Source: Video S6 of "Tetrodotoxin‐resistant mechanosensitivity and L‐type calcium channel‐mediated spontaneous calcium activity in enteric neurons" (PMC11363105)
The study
The authors image calcium in the enteric nervous system of embryonic, fetal, early postnatal and adult mouse gut, and test how channel-blocking drugs and mechanical stimulation affect it.

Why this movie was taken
It is part of the drug tests on spontaneous activity. It shows an E18.5 mouse duodenum kept in oxygenated medium at about 36.5 °C, before and 15 min after nicardipine (10 µM), an L-type calcium channel blocker. Here the gut is not pressed against the dish bottom, so it is free to move; in companion recordings it was pressed down. GCaMP6f (grey, brighter when intracellular calcium rises) is expressed in neural crest derivatives: neurons, glia and progenitors. In about 20% of embryos smooth muscle also expresses it. Single-view spinning disk confocal recording, ×10 objective, 2 frames per second; the two conditions are labelled and shown one after the other. The printed clock does not appear to include the 15 min wait. Scale bar 100 µm.

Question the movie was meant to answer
How do calcium activity in the enteric nervous system and movement of an unrestrained gut compare before and after nicardipine?

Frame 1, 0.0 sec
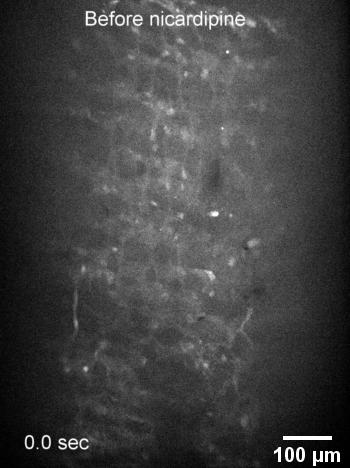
This is the wall of a near-term mouse duodenum, where neural crest-derived neurons, glia and progenitors form the enteric plexus, with the myenteric layer lying between circular and longitudinal muscle. In fetal gut, as known from other work, rhythmic contractions arise largely in the muscle itself: depolarisation opens L-type calcium channels, and calcium entry drives shortening. Neurons also carry L-type channels alongside other voltage-gated types, and contraction can stretch them. Nicardipine therefore probes two things at once: whether the muscle needs L-type entry to move, and whether neural calcium activity continues when that entry, and any mechanical drive from movement, is removed.

Before the drug, the plexus appears as a loose mesh of dim GCaMP6f-expressing cells and strands around darker, cell-poor gaps, with thin fibre-like processes near the flanks of the tube. Most cells are probably near resting calcium. A few compact cells are much brighter, which could mean raised calcium at this instant, but also high reporter expression or a dying, calcium-loaded cell. No broad bright muscle sheet stands out, so the reporter probably sits mainly in crest derivatives here. One frame cannot establish firing or contraction; cells must be followed as the free gut moves, since movement through focus can mimic calcium changes.

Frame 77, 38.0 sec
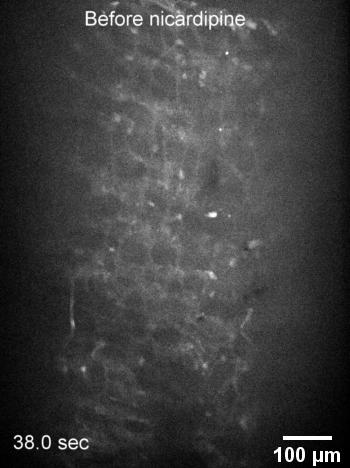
Individual crest-derived cells are firing brief, unsynchronised calcium transients while the wall only sways. Some forty local rises of more than 20% appear across the plexus in these 38 s, each usually lasting several seconds: for example a cell near the edge of the mesh at about 5-8 s, one beside the spindle-shaped cell at 7-14 s, and clusters at 28-38 s. They remain when each cell is followed through the movement, and their neighbours stay steady, so local calcium rises explain them better than defocus. Whether these cells are neurons or glia cannot be told from the reporter.

The strongest rise is in the lower end of the flank fibre, which is already bright, climbs by about 60% from 21 s to a peak near 29 s, and then partly falls. That is far slower than a single spike, so it is probably prolonged firing or a glial or store-release rise. The most intense compact cell stays bright throughout; high expression or calcium loading fits better.

The wall sways sideways by about 9 µm and back by about 13 µm, with spacings changing by less than 2%. No local shortening accompanies this, so passive drift, medium flow or weak contraction elsewhere could cause it.

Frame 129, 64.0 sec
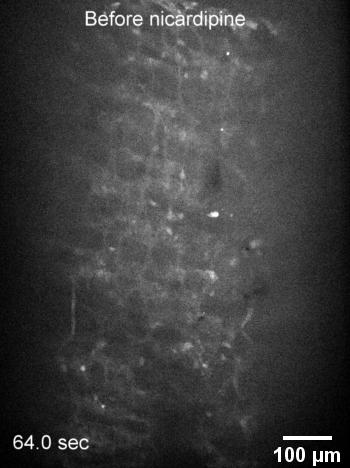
Single crest-derived cells keep firing calcium transients out of step, although the wall is now almost still. In the upper plexus neighbouring cells flare one after another between about 40 and 47 s, and most have faded by 52 s. A lower-plexus cell flares at 43-48 s, and a cell roughly 90 µm from the steadily bright one starts at 64 s. The wall moves only about 4 µm and its spacings hold to within about 2%, so gross movement cannot make these flashes and they arise without visible local contraction.

The kinetics differ between cells. A small spot in the lower plexus rises at 59-60 s and is still bright at 64 s. The lower end of the flank fibre brightens a second time at about 46-50 s and then falls to a stable low level by about 58 s, while the shaft stays visible. Two rises in half a minute, followed by a lasting fall, point to changing calcium in that part of the fibre rather than to focus. No coordinated wave crosses the network.

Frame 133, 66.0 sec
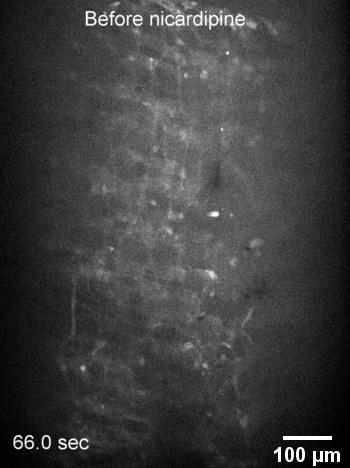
One upper-plexus cell starts a new calcium transient here: it is dim at 64 s, clearly brighter by 65 s and still bright at 66 s, while the two round cells nearby barely change. A local rise within about 1 s fits calcium entry during firing, although a glial rise cannot be excluded. The cell that lit up at 64 s, about 90 µm from the steadily bright one, is slowly dimming. The small spot in the lower plexus is also falling, and is close to background by 66 s while the bright cell above it persists; it has stayed raised since about 60 s, so this is a transient of several seconds rather than permanent calcium loading.

The wall as a whole moves by less than about 1 µm, and overall detail is not lost, so these opposite changes in separate cells are calcium signals and not tilt. No contraction is visible.

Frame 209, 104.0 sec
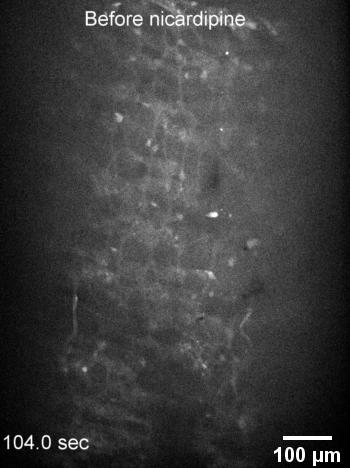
Crest-derived cells continue to fire singly or in very small groups while the wall shows no shortening, so this baseline activity does not appear to need strong local contraction. The upper-plexus cell that began to rise near 65 s stays raised, peaks at about 71 s and returns to background by about 78 s. Its transient lasts about 13 s, more like a burst of firing or a slow glial rise than a single spike. The small lower-plexus spot, silent at 68-70 s, fires again at about 72-78 s, some 15 s after its first transient, so it can recover and repeat.

Other sites then take turns: cells near the plexus edge at about 93-97 s, one of the two round upper cells at 94-101 s, and at 101-104 s another plexus-edge cell plus one in the upper-middle plexus beside a dim round neighbour. The flank fibre's upper segment brightens by about half at 100-106 s with the shaft unchanged, probably a local calcium rise. No wave links these sites; rises begin at times that look random.

The wall drifts sideways by about 9 µm and partly returns, with spacings changing by about 2% or less, which looks passive.

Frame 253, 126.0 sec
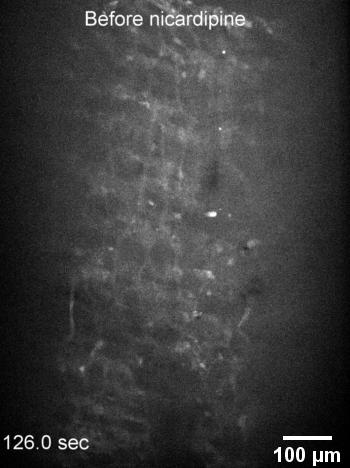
Crest-derived cells continue to fire in rotation rather than together. The cell at the plexus edge, bright from about 103 s, declines in steps and is lost into the background by about 122 s, with a small second rise near 115 s; its calcium is cleared slowly and topped up by repeated firing. It also fired at about 30 s. In the upper-middle plexus two touching cells fire in succession: the first is already falling when the second, quiet until then, rises at 109 s and fades by 116 s. The lag of about 8 s could mean slow coupling or chance. Two other cells flare at 110-112 s, one beside the spindle-shaped cell, and fade by 115-118 s. The spindle's neighbour had fired at 8 s, so single cells recur after long silences.

A different response appears farther toward the flank: a ring about 20 µm across brightens at about 122-124 s and is almost gone by 126 s. The ring may be cytosol around a nucleus that largely excludes GCaMP6f, or processes around another cell.

The wall drifts by about 8 µm with spacings nearly unchanged. No contraction or network-wide wave appears.

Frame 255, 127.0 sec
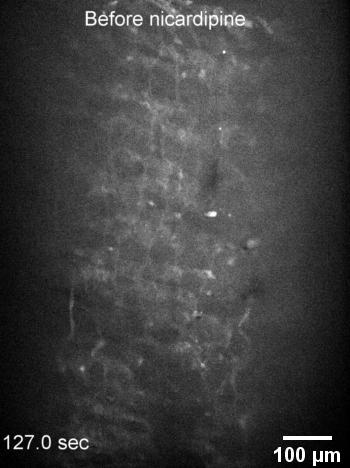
The plexus is quiet over this second: no cell shows a convincing new calcium transient, and the ring-like signal toward the flank has almost finished fading. The gut wall is also still, with landmarks moving by well under a micrometre, so there is no sign of shortening. Fine processes on the flanks look slightly crisper, but this happens over much of the field at once and without displacement, so it is probably image quality rather than tissue tilt or firing.

A quiet second in a plexus where a new rise starts somewhere about once per second is what independent, randomly timed firing would give. It does not mark a pause of the whole network.

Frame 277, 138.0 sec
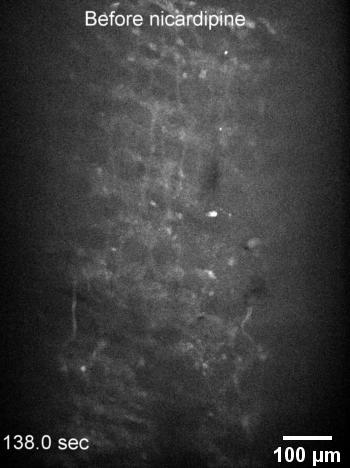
Crest-derived cells resume firing in small local groups while the wall stays nearly still. In the lower-middle plexus, a crescent some 30-40 µm long lights up at about 131 s, fades at 136-137 s and is gone by 138 s. It is too long for one typical cell body, so it is probably a process or several adjoining cells curving along a ganglion edge. The same place fired at about 24 and 86 s, so the unit recurs.

About 90 µm from the steadily bright cell, a cell brightens at 133-134 s and has largely dimmed by 138 s, while another roughly 30 µm from it begins to rise at about 136-138 s. The first cell also fired at 64 s, and the second was weakly raised at about 63-71 s. Two joint episodes make local coupling, through synapses, gap junctions or released transmitter, more plausible, but the lags differ and chance is not excluded. Another cell near the plexus edge brightens at 134-136 s.

The steadily bright cell moves by only about 2 µm. No network-wide wave or contraction appears.

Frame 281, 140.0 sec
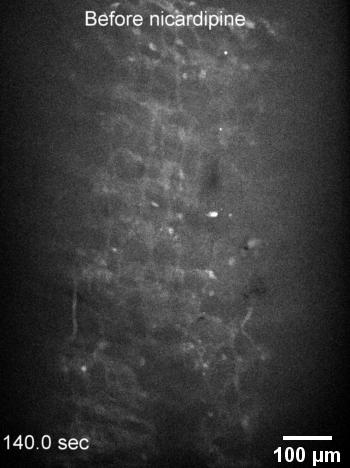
Two crest-derived cells are in the rising phase of calcium transients, while the gut wall hardly moves. The cell near the top of the plexus, climbing since about 136 s, brightens further through 139 and 140 s, while the paired round cells below it barely change. The cell about 30 µm from the one that flared at 134 s also rises steeply between 138 and 140 s, after its neighbour has dimmed. Rises spread over several seconds suggest repeated firing or a slow glial or store-release signal more than a single spike.

The spindle-shaped cell moves about 4 µm in the same direction as the steadily bright cell, which moves about 2 µm, so the two come closer by less than 2% of their separation. Most of the wall shifts by less than about 1 µm. This is a small local drift and not evidence of muscle shortening. No coordinated wave appears.

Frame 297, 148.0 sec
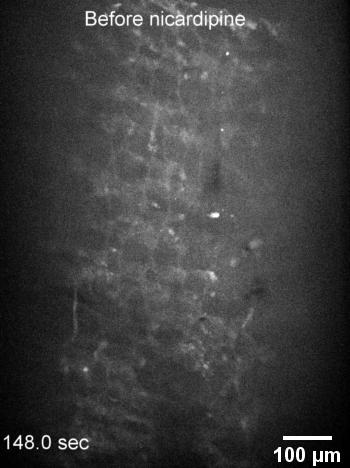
Two neighbouring sites on a strand in the upper-middle plexus fire one after the other. A segment of the strand rises at about 143-144 s, and a second spot some 20 µm below it rises at about 147 s and is bright at 148 s. The short stretch between them stays comparatively dim, so the signal steps from one site to the next instead of creeping along the strand. A lag of 3-4 s is far too slow for an action potential in one axon. Delayed firing of an adjoining cell, or glial or store-release signalling, fits better, although chance succession is possible. The same segment was also bright at 0 s and around 50 s.

The cell near the top of the plexus peaks at about 141-142 s and is mostly faded by 148 s, giving a transient of about 12 s while the paired round cells below hold steady. The cell below the spindle-shaped cell stays raised.

The wall drifts by about 4 µm or less without shortening.

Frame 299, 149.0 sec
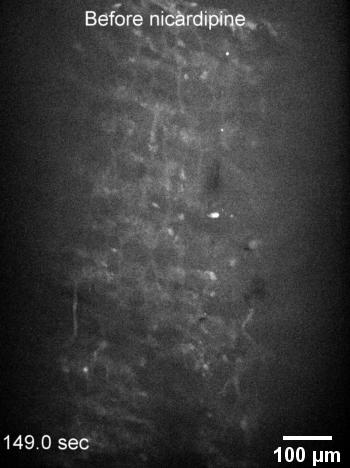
No cell starts a convincing new calcium transient over this second, and the wall is practically motionless, with landmarks shifting by less than half a micrometre. The two sites on the upper-middle strand are still raised: the upper segment continues its slow decline and the spot below it has passed its peak and dims slightly. Both are falling gradually with the strand itself unchanged, as expected if calcium is being cleared from two separate sites after firing. The signal advances no farther along the strand.

The stillness also argues that these two rises were not produced by the strand tilting into focus. There is no local shortening.

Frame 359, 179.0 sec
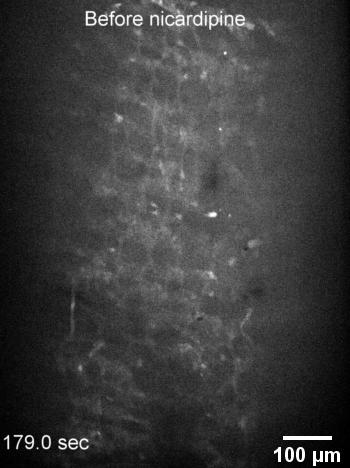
Crest-derived cells keep firing in turn across separate parts of the plexus, with no wave linking them and no sign of rundown: nearly forty local rises of more than 20% occur in these 30 s. A cell near the top and a compact group in the lower plexus flare at about 158-159 s and fade over the next 5-8 s; the lower group fires again near 176 s. A cell just above the flank fibre follows at 168-170 s, one at the plexus margin at 170-175 s, and at 176-179 s the plexus-edge cell and the cell beside the spindle-shaped cell, both of which had fired earlier. This scattered, recurrent pattern fits spontaneous firing in single cells or small local circuits.

The oval cell below the spindle-shaped cell dips at about 151 s, fires again at 154-160 s and is back near background by 170 s. The upper-middle strand sites have faded by about 160 s while the shaft remains faintly visible, which supports a local transient there.

The wall drifts about 4 µm one way by 162 s and then about 7 µm back; a lower-flank spot moves about 10-12 µm. Overall shortening stays around 1% or less, so strong contraction is not evident.

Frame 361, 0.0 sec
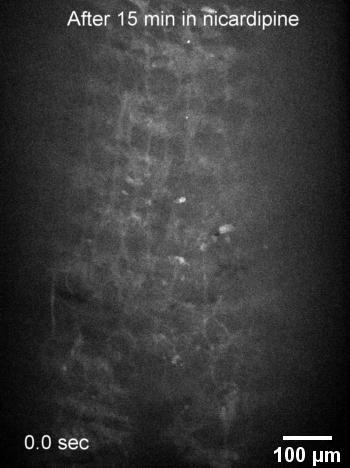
The same wall has now had 15 min in nicardipine, enough to block most L-type channels in fetal muscle; in cultured embryonic mouse gut 10 µM abolished motility [PMC11458798]. This first moment cannot show whether contraction has stopped. Crest-derived cells could still fire through sodium channels and other calcium channels, so recurring transients in a motionless wall would separate neural activity from muscle drive.

The landmarks survive the wait: the steadily bright cell, the oval cell near it, the flank fibre and the lower-flank spot remain recognisable. The bright cell lies about 65 µm from its former place, the flank fibre and lower spot only about 40-45 µm, a graded shift that fits a tube that has moved and rolled slightly about its long axis. Lengthwise spacings are within about 1% of before and crosswise spacings about 5% shorter, which rolling alone could explain, so there is no clear relaxation or tonic shortening.

The paired round upper cells and the margin cell bright at 179 s no longer stand out, whereas an elongated group in the middle plexus does. Altered focus or random firing phase could explain both, so reduced activity cannot be inferred from one moment.

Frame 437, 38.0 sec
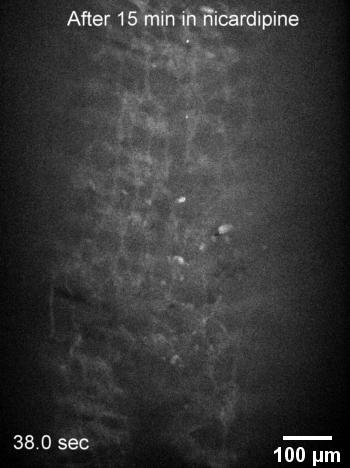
Crest-derived cells still fire isolated calcium transients with L-type channels presumably blocked, but much less often than before. About 18 local rises of more than 20% occur in these 38 s, against about 41 in the first 38 s of the baseline, and large ones are rarer still. L-type entry therefore probably supports much of the baseline activity, directly in these cells or through the cells that drive them, while the remainder does not need it. Sodium-channel firing with other calcium channels, or store release, could carry what is left.

The elongated middle-plexus group, bright at 0 s, fades over about 10 s. A small lower-plexus cluster flares at 24-26 s, a compact cell to one side at 30-35 s, and a patch near the plexus edge at 34-39 s; the largest bright cell also brightens modestly at about 30-38 s. Their neighbours hold steady.

The wall sways sideways by about 15 µm between 12 and 26 s and returns by 38 s, with spacings changing by little more than 1%. The sway is as large as at baseline despite the block, so it is more likely passive drift or medium flow than muscle work.

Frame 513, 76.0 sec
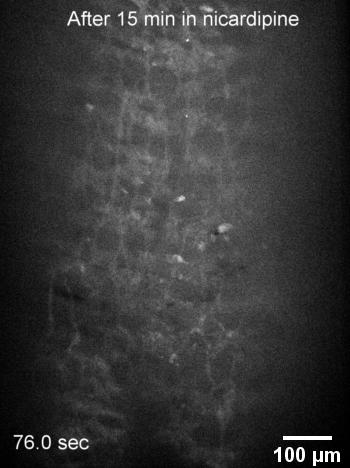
Crest-derived cells go on firing locally and out of step, at the reduced rate seen since the start of the drug record: about 20 rises of more than 20% in 38 s, few of them large. The clearest case is the upper part of the flank fibre, where a compact spot flares at about 42-49 s, returns to baseline, brightens more weakly at 62-67 s and is gone again by 70 s. The shaft stays visible throughout, so a local calcium rise fits better than defocus, probably in a small cell body or swelling on the fibre. A similar rise occurred there at 100-106 s before the drug, so this site can fire without L-type current.

A cell just above that fibre rises within about 2 s at 66 s and then decays slowly, still raised at 76 s. A lower-plexus cluster flares at 69-72 s, and a cell at the upper margin at 74 s. A middle-plexus site about 55 µm from the largest bright cell fires briefly at 52-54 s.

The wall moves only about 6 µm with its spacing kept, so no contraction is evident. But the baseline also showed no shortening, so this does not show that nicardipine stopped movement.

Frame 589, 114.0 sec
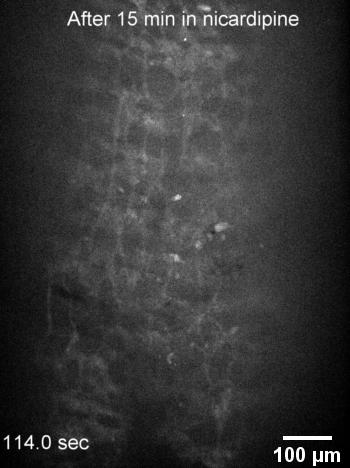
Crest-derived cells still show local calcium rises under nicardipine, but few and separate: about 12 of more than 20% in these 38 s. The cell at the upper margin, bright at 74-76 s, decays to near background by about 84 s and makes a small second rise at 86 s. The largest bright cell brightens by about 15% at 79-86 s. A small middle-plexus spot about 55 µm from it stands out at 88-90 s, at a site that also fired at about 53 s, so it is recurrent. In the lower flank a cell rises from about 85 s and declines over some 15 s, a slow event that could be prolonged firing or glial. Nearby landmarks hold steady, so local calcium entry or store release is likelier than movement, and no wave joins the sites.

The wall drifts about 6 µm, with spacings changing by less than 1%, so no contraction is evident. The sparseness is real compared with the baseline, where every equally long stretch held two to four times as many rises; loss of L-type entry is the likeliest cause, although the record has no vehicle control.

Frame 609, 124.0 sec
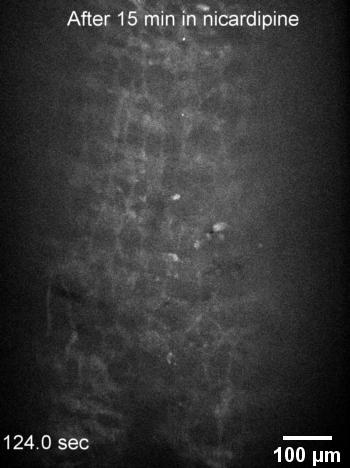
A small group of crest-derived cells or processes fires together here, so local calcium activity continues under nicardipine. The group lies in the middle plexus, roughly 55 µm from the largest bright cell. It is at background at 117 s, bright as several short streaks at 118-119 s, weaker by 120 s and back to background by 122 s. The largest bright cell and the oval cell stay steady, which argues against tissue moving through focus. A rise within about 1 s and a fall over about 3 s fits a short burst of firing carried by other channels, although glial store release is possible.

The same site fired at about 53 and 89 s, and weakly near 10 s, so it repeats roughly every 30-45 s. A site within about 15 µm of the matching position fired every 41-47 s before the drug, so a slow local rhythm may persist through the block. A second small spot about 155 µm away rises over the same seconds, which may be chance, and no wave crosses between them.

The wall drifts only about 3 µm, with no shortening, so this activity does not need visible local contraction.

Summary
In fetal gut, muscle contraction depends largely on calcium entry through L-type channels; in cultured embryonic mouse gut 10 µM nicardipine abolished motility [PMC11458798]. Crest-derived cells express L-type and other calcium channels before birth [PMC4370736]. Before nicardipine, these cells fired local calcium transients all over the plexus, about 70 rises of more than 20% per minute, each lasting roughly 3-15 s. Their onsets looked random and no wave joined them. Many sites recurred: a plexus-edge cell at about 30, 104 and 177 s, a cell beside the spindle-shaped cell at 8, 112 and 177 s, a curved process or cell group at 24, 86 and 133 s. There was no rundown over 180 s. The wall drifted sideways by up to about 15 µm, with lengthwise strain under 1% and crosswise strain around 2% or less.

After 15 min in the drug the same landmarks had shifted and the tube had probably rolled slightly. Transients continued but were much sparser: about 27 per minute above 20%, and about 11 instead of 42 per minute above 30%. Clear survivors were a lower-plexus cluster at 24-26 s, the flank fibre's upper part at 42-49 and 62-67 s, and a middle-plexus group at 118-121 s. The wall swayed by about 15 µm at 12-38 s, again without shortening. Whether the active cells were neurons, glia or progenitors cannot be told from the reporter.

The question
Calcium activity falls by about 60% for small rises and about 75% for large ones, and does not disappear. Every minute of the baseline held more rises than any minute in the drug; noise and the visibility of test transients were similar, and baseline activity showed no fading that bleaching would cause. In the authors' companion recording of a pressed-down gut (Video S5) the same count fell from 43 to 9 in equal times. So L-type channels probably support much of this activity, and a remainder needs neither them nor visible local contraction. Part of the fall could still come from changed position and depth or from time, since there is one gut and no vehicle control.

The movement comparison is weak. No phasic shortening was visible in either condition, and slow nearly rigid drift occurred in both, so the movie cannot show that nicardipine stopped contraction. Because the wall was not contracting visibly before the drug, loss of visible local movement is an unlikely reason for the fall in calcium activity.

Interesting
Some sites kept firing without L-type current. The flank fibre's upper part rose at 100-106 s before the drug and twice in it, about 15 µm apart. A middle-plexus site fired at about 53, 89 and 118 s in the drug, and a site within about 15 µm of its matching position fired every 41-47 s before. Survival in the drug is fairly clear, shared identity less so. These could be cells that rely on N-type channels or store release; tetrodotoxin, N-type block, store depletion and later neuronal and glial staining would test it.

The fall looked uneven: large rises dropped from about 19 to 2 per minute in the upper plexus, but from 13 to 6 in the lower. Cell types or drug access may differ along the tube, though the lower region also changed its focus; low confidence. Volume imaging with washout and a vehicle control would separate these.

At 143-147 s, two sites about 20 µm apart on one strand fired in succession, with the stretch between them dimmer. Relay between cells or glial signalling could give a lag of 3-4 s, but with firing this frequent it may be chance. Glia-restricted GCaMP, then purinergic or gap-junction block, would test it.

